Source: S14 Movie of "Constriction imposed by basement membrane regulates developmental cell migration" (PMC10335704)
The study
The authors use the Drosophila egg chamber, where a group of border cells leaves the anterior follicular epithelium and travels between the nurse cells to the oocyte. The nurse cells are enclosed by a monolayer of follicle cells, itself wrapped in a basement membrane. They ask whether the mechanics of these outer layers matter for border cell migration.

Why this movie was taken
To manipulate follicle cells without touching the border cells. Top: control (tslGFP; mirrGal4). Bottom: tslGFP; mirr>AbiRNAi, in which Abi (Abelson interacting protein) is knocked down by RNAi only in the central region of the follicular epithelium, as a way to alter follicle cell tension. Green is tslGFP, which marks the border cells and a group of posterior follicle cells. Live confocal imaging of cultured, dissected stage 9 egg chambers; anterior left, posterior right. 50 frames, about 3 min apart; printed clock 00:00 to 02:27 h. A panel may go black when its recording ends. Scale bar 20 µm.

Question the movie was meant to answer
Does depleting Abi in central follicle cells affect border cell migration, and if so, how and where along the path?

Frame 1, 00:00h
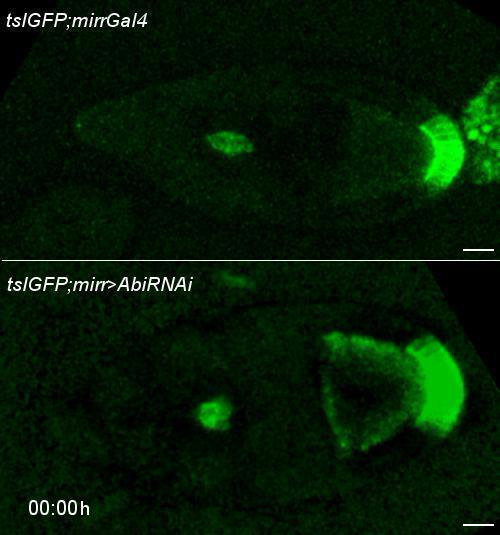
The egg chamber is a germline cyst of nurse cells and an oocyte, enclosed by follicle cells and basement membrane. In normal stage 9, the border cells carry the polar cells out of the anterior epithelium and squeeze as one cluster between nurse cells. They follow growth factor cues from the oocyte, pulling with Rac-driven protrusions and gripping through E-cadherin. Abi belongs to the WAVE complex, which promotes branched actin and follicle cell protrusions (PMC11829772), so losing it in the central follicle cells probably shifts their cortical tension. The border cells should keep their own Abi, so any change in their movement would point to influence from the surrounding epithelium.

Both clusters have already detached and lie among the nurse cells, with roughly 60 µm still to go to the oocyte in each. The mirr domain marked in another movie of this study is a belt about 70 µm long just anterior to the oocyte; if it lies alike here, both groups already face the manipulated zone, and the earlier path is not sampled. The control cluster is elongated along its path, as in a polarised group; the one in the AbiRNAi chamber is compact and round, though a single time point cannot make that a phenotype. The posterior follicle cells form a tslGFP-positive cap behind each oocyte. The oocyte rim glows strongly in the AbiRNAi chamber, possibly from yolk autofluorescence or secreted reporter; another mirrGal4 control shows the same, so it is not an Abi effect.

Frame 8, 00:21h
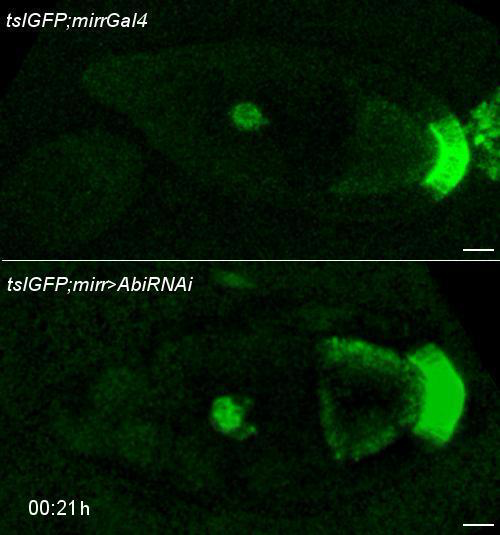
Both clusters keep advancing toward the oocyte, so at this stage Abi loss in the central follicle cells has not blocked migration. The AbiRNAi cluster gains about 9 µm in 21 min. The control gains somewhat less, roughly 4-8 µm once the chamber's tilt is discounted; that tilt explains most of its apparent sideways shift.

The control border cells draw in their rear more than they extend their front, turning the elongated group into a rounder one with a short leading protrusion. In the AbiRNAi chamber, the border cells push out a forward protrusion within the first few minutes and keep it, with a second projection beside it by 00:21h. Their protrusive machinery therefore still works, as expected if the knockdown spares them, and the body probably follows by adhering to nurse cells and contracting behind.

The earlier elongated-versus-compact contrast was a passing state, since the shapes have now largely swapped. One chamber each cannot yet establish a speed difference.

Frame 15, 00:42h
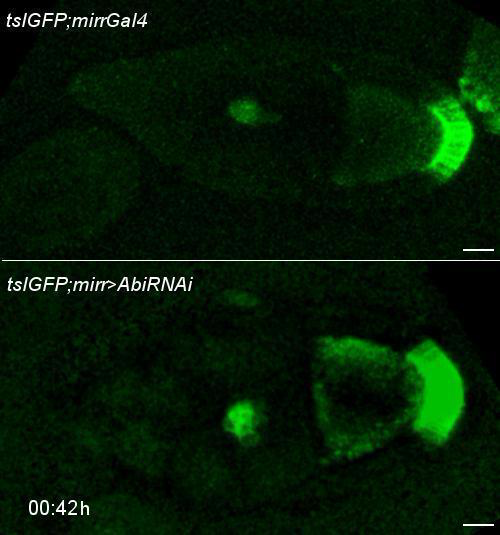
The AbiRNAi cluster keeps travelling while the control cluster gains less. With Abi depleted in the central follicle cells, the border cells advance another 9 µm, mostly between about 00:27 and 00:36h. The two forward projections last into the start of that move, then shorten as the body comes up and the rear follows. This fits an extend, grip and pull-up cycle, although adhesion and contraction are not labelled. The oocyte's anterior edge also moves 2–3 µm toward them.

The control border cells stay at nearly the same distance from the posterior follicle cells, yet move about 6 µm away from the chamber's anterior tip. The two measures differ because the oocyte lengthens by some 7–9 µm in this interval, probably by growing, and this separates the posterior cap from the nurse cells. Through the nurse cells themselves, then, the control group advances slowly rather than standing still. It remains polarised and extends one thin leading protrusion from about 5 to 13 µm, probably probing between nurse cells before gaining traction.

Faster travel with Abi depleted now spans two intervals, suggesting less resistance from the outer layers, but pauses and chamber-to-chamber variation could also explain it.

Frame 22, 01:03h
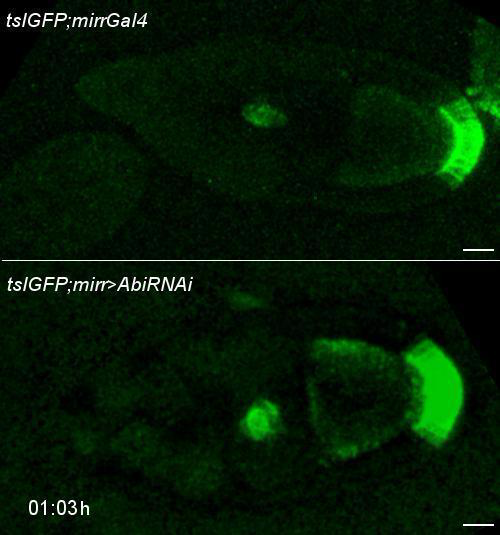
Both border cell groups move forward, but the AbiRNAi group gains much more ground. It advances about 12 µm while its posterior follicle cap stays in place. One or more dimmer cells spread broadly ahead of the bright core from about 00:45 to 00:57h, reaching some 8 µm beyond it, and the core then closes up to them. A broad leading lobe rather than a thin process therefore probably provides the traction here. With the oocyte's front edge also approaching by about 4 µm, the gap falls from roughly 35 to about 20 µm.

The control group now pulls its body into its leading protrusion. The thin process persists to about 00:54h, then shortens and broadens as the rear comes up, leaving an elongated group. A small second projection also appears on its flank from about 00:54h, so probing is not confined to the front. The body gains about 4 µm toward the posterior follicle cells, or 6 µm from the anterior tip, and the leading tip gains none toward the posterior cells. That earlier probe therefore probably did gain some grip.

A third interval favours faster migration with Abi-depleted central follicle cells, consistent with a non-autonomous mechanical effect, though their tension remains unmeasured and each condition is one chamber.

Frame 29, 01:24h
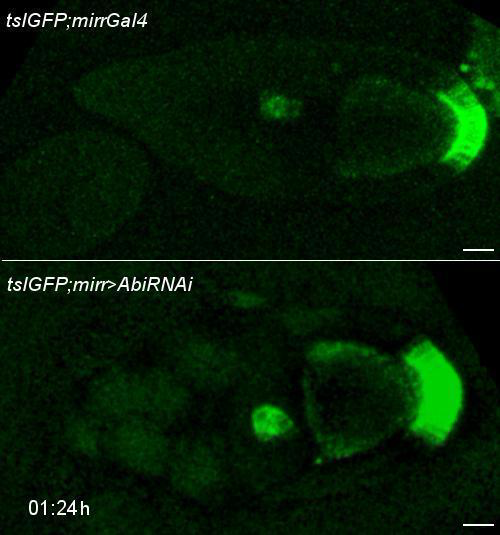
The control border cells now catch up in speed, so the migration difference seen earlier does not persist through this stretch. Their body advances about 8–10 µm, mostly after 01:12h. The leading tip reaches forward first and then holds its position while the body draws up behind it, probably because the front has gained firm adhesion to nurse cells. The control oocyte meanwhile extends its front edge by 8–10 µm relative to the posterior follicle cells, so its growth closes as much of the gap as the border cells do: about 42 µm at the start, about 24 µm now.

In the AbiRNAi chamber, the border cells advance about 7 µm in two steps. They gain some 3 µm by 01:12h as the group turns from round to irregular, stay in place until about 01:18h, then gain another 2–3 µm as a compact group with a tapered front. The oocyte's anterior edge shifts 2–3 µm toward them, leaving only about 6–8 µm to contact.

The AbiRNAi group therefore remains well ahead because of its earlier gains. Its slowing could reflect the cellular geometry near the oocyte, a fading benefit of Abi loss or an ordinary pause. The movie so far supports faster travel over part of the path, not a uniformly higher speed.

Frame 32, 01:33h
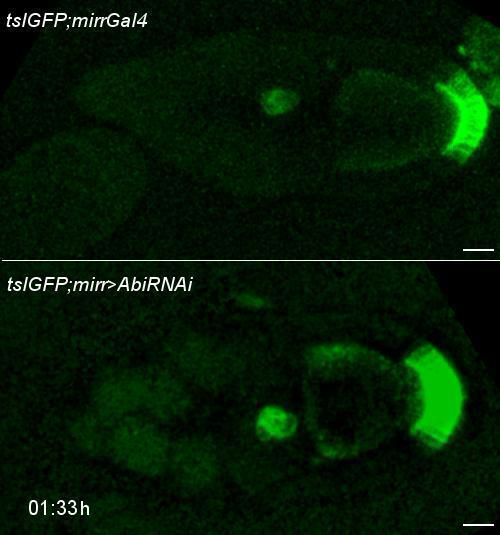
Both border cell groups slow down in these nine minutes, so the late bursts seen after 01:12h were not steady travel. The control group makes no clear net progress relative to the posterior follicle cells; the chamber again rocks sideways. Its leading extension narrows to a short point by 01:27h, lasts to 01:30h, then is drawn in by about 2 µm, leaving a compact, rounder cluster. The border cells are probably resetting their front between pulls, with a little over 20 µm still to the oocyte.

The AbiRNAi group creeps forward about 2–3 µm while its tapered front becomes blunter, so the body moves more than its leading tip. One border cell bulges at the leading side, probably as cells exchange positions or press between nurse cells. About 5–8 µm remain to the oocyte.

Abi loss therefore still shows as an earlier lead, and nine minutes is too short to compare speeds.

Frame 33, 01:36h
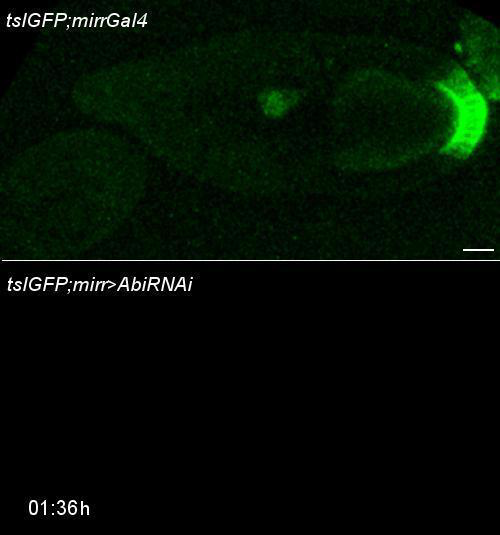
The control border cells start a new probing step without carrying the group forward. A short, tapered protrusion now reaches about 3 µm further toward the oocyte from the leading side, while the brighter body stays put or settles back slightly relative to the posterior follicle cells. This supports the earlier idea that the front was resetting: the group rounded up, and leading cells are now probably rebuilding a Rac-driven extension between nurse cells, with no sign yet of a pull. About 20 µm still separates its tip from the oocyte.

The AbiRNAi recording has ended, so its blank panel says nothing about the cells. Its border cells were last seen 5–8 µm short of the oocyte, and their arrival is not shown. Summed over that recording, they advanced roughly 40 µm. The control advanced about 15 µm toward its posterior follicle cells, or about 30 µm from its anterior tip; the difference is chamber lengthening, mostly of the oocyte. The AbiRNAi lead therefore holds by either measure, but its size is uncertain. That fits reduced resistance from Abi-depleted central follicle cells, but this is one chamber per condition and tension was not measured.

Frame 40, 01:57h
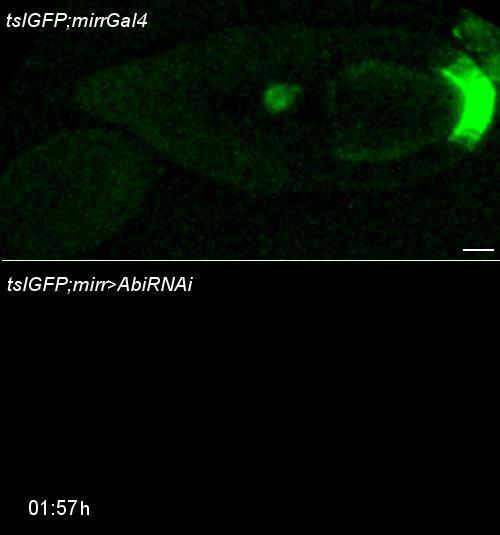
The control border cells stay in a pause: they probe forward, but the group gains no clear ground against either end of the chamber. Their rear draws in by about 3 µm while the leading tip ends almost where it began, leaving the group rounder. The earlier protrusion shortens by about 01:48h, and a short point then re-forms on the oocyte-facing side. This continues the resetting seen since 01:24h: the group stays polarised, but its new Rac-dependent extension probably has not yet gained enough grip to pull the body forward.

The oocyte lengthens in both directions meanwhile. The posterior follicle cap moves some 5 µm away from the anterior end, and the oocyte's front edge comes about 4 µm closer to the border cells, leaving about 17 µm. This continues the steady extension of earlier intervals, so oocyte growth is the likely cause, though tilt may contribute. The cap's abrupt brightening at 01:51h coincides with lower image noise, so it does not show rising tslGFP expression.

This long pause shows how intermittent control migration is, so only average travel is comparable with the AbiRNAi chamber.

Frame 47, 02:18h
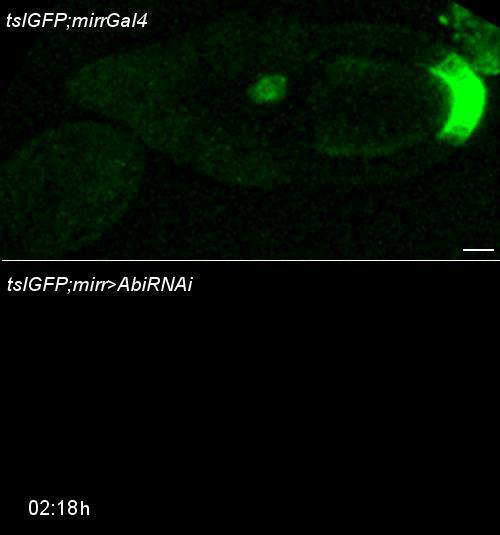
The control border cells remain stalled, for almost an hour now since about 01:24h, and they still have roughly 15 µm to go to the oocyte. The chamber drifts as a whole, and once that is discounted the cluster body makes no clear net progress relative to the posterior follicle cells. The leading point is drawn in by about 02:06h. The front then alternates between blunt and slightly pointed, and it ends about 4 µm further from the posterior cap while the rear tapers backward. The cells are thus changing shape without moving the group, probably because the new extensions fail to hold on the nurse cells and retract.

The oocyte's faint front edge shifts several µm toward the border cells, so the small narrowing of the gap is not migration. Oocyte growth could cause this, as could tilt or a change of focal plane.

This stall widens the contrast in average progress with the AbiRNAi chamber, but that group was not recorded over the same late period.

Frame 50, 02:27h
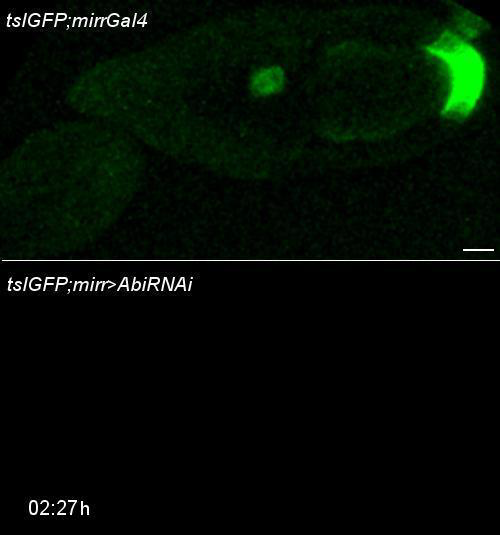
The control border cells end the recording still paused, about 12–15 µm short of the oocyte. The chamber pivots, swinging its posterior end sideways, but the cluster keeps its distance from the posterior follicle cells. The rear taper draws in and the short front projection disappears, leaving a rounder group. The cells are therefore still remodelling, and the latest extensions have probably been withdrawn without gaining grip on the nurse cells.

The oocyte's faint front edge holds or gains another 1–2 µm relative to the posterior follicle cells. Its steady extension over the whole recording, about 40 µm, makes growth more likely than a passing tilt or focus change, and it, not migration, has narrowed the gap during the stall.

After nearly two and a half hours, the control group is still further from the oocyte than the AbiRNAi group was at 01:33h. The movie thus favours non-autonomous acceleration by Abi loss in central follicle cells, mainly along the earlier part of the recorded path. Reduced mechanical resistance is a plausible cause, but tension was not measured, and this hour-long stall in a single control chamber could also reflect individual variation or culture conditions.

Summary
Border cells carry the polar cells between nurse cells to the oocyte, guided by its cues. In other work they pull with Rac-driven protrusions and E-cadherin grip. Both groups begin already detached, about 60 µm from the oocyte. In the chamber whose central follicle cells lack Abi, border cells advance in steps: about 9 µm by 00:21h, 9 µm by 00:42h, 12 µm by 01:03h, then more slowly. They have moved about 40 µm when last seen at 01:33h, 5–8 µm from the oocyte. Control border cells extend a thin protrusion around 00:42h, then draw their bodies up and move fastest after 01:12h. At 01:33h a little over 20 µm remains. They then repeatedly change shape without clear progress, ending at 02:27h still about 12–15 µm away. Control displacement by 01:33h is about 15 µm toward the posterior cap but about 30 µm from the anterior end, because the chamber lengthens, mostly at the oocyte. During the stall, the extending oocyte rather than migration narrows the gap.

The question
The movie answers partly. Abi depletion in central follicle cells does not block migration, and border cells approach the oocyte faster than in this control. Frames 00:00, 00:42 and 01:33h show this best: from similar starting gaps, the remaining distance falls to 5–8 µm with AbiRNAi and a little over 20 µm in control. Average travel to 01:33h is about 25 µm/h against 10–19 µm/h, depending on the reference. The lead builds mainly in the first hour; control speed catches up from 01:03 to 01:24h. If the mirr domain matches the belt marked in another movie of this study, about 70 µm just anterior to the oocyte, the recording covers the stretch under the manipulated cells and not the earlier path. Detachment was not recorded, nor was arrival. The border cells presumably retain Abi, so an effect would be non-autonomous, perhaps through lower mechanical resistance. Tension was not measured, knockdown was not visible, and each condition is one chamber. Another mirrGal4 control in this study crosses a similar stretch at about 30 µm/h, so this pair alone cannot separate faster AbiRNAi cells from an unusually slow control.

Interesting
1. Control border cells stall from about 01:24h while still extending and withdrawing short protrusions. Grip or the space between nurse cells may limit them, rather than protrusion itself. The stall is clear against both ends of the chamber; its cause is uncertain, and culture decline is possible, although the oocyte keeps lengthening. Imaging F-actin, E-cadherin and nurse cell membranes in several chambers would test this.

2. The oocyte extends toward the border cells in both chambers, and more in the control: about 25 µm by 01:33h and 40 µm by the end, against about 13 µm with AbiRNAi. Oocyte growth probably explains it, with some tilt possible; Abi loss is not needed. I am confident of the extension, less of a difference between genotypes. Three-dimensional volume measurements in both would show whether altered follicle cell tension changes oocyte growth or shape.

3. Rounded areas of diffuse signal gradually brighten in the anterior nurse cells of the AbiRNAi chamber, roughly doubling by 01:33h while the signal outside stays level. Similar areas appear late in another mirrGal4 control, so Abi loss is probably not the cause. Their size and shape suggest nurse cell nuclei, with focus drift possible; confidence is low. Imaging z-stacks with a DNA dye and a reporter-free control would tell.

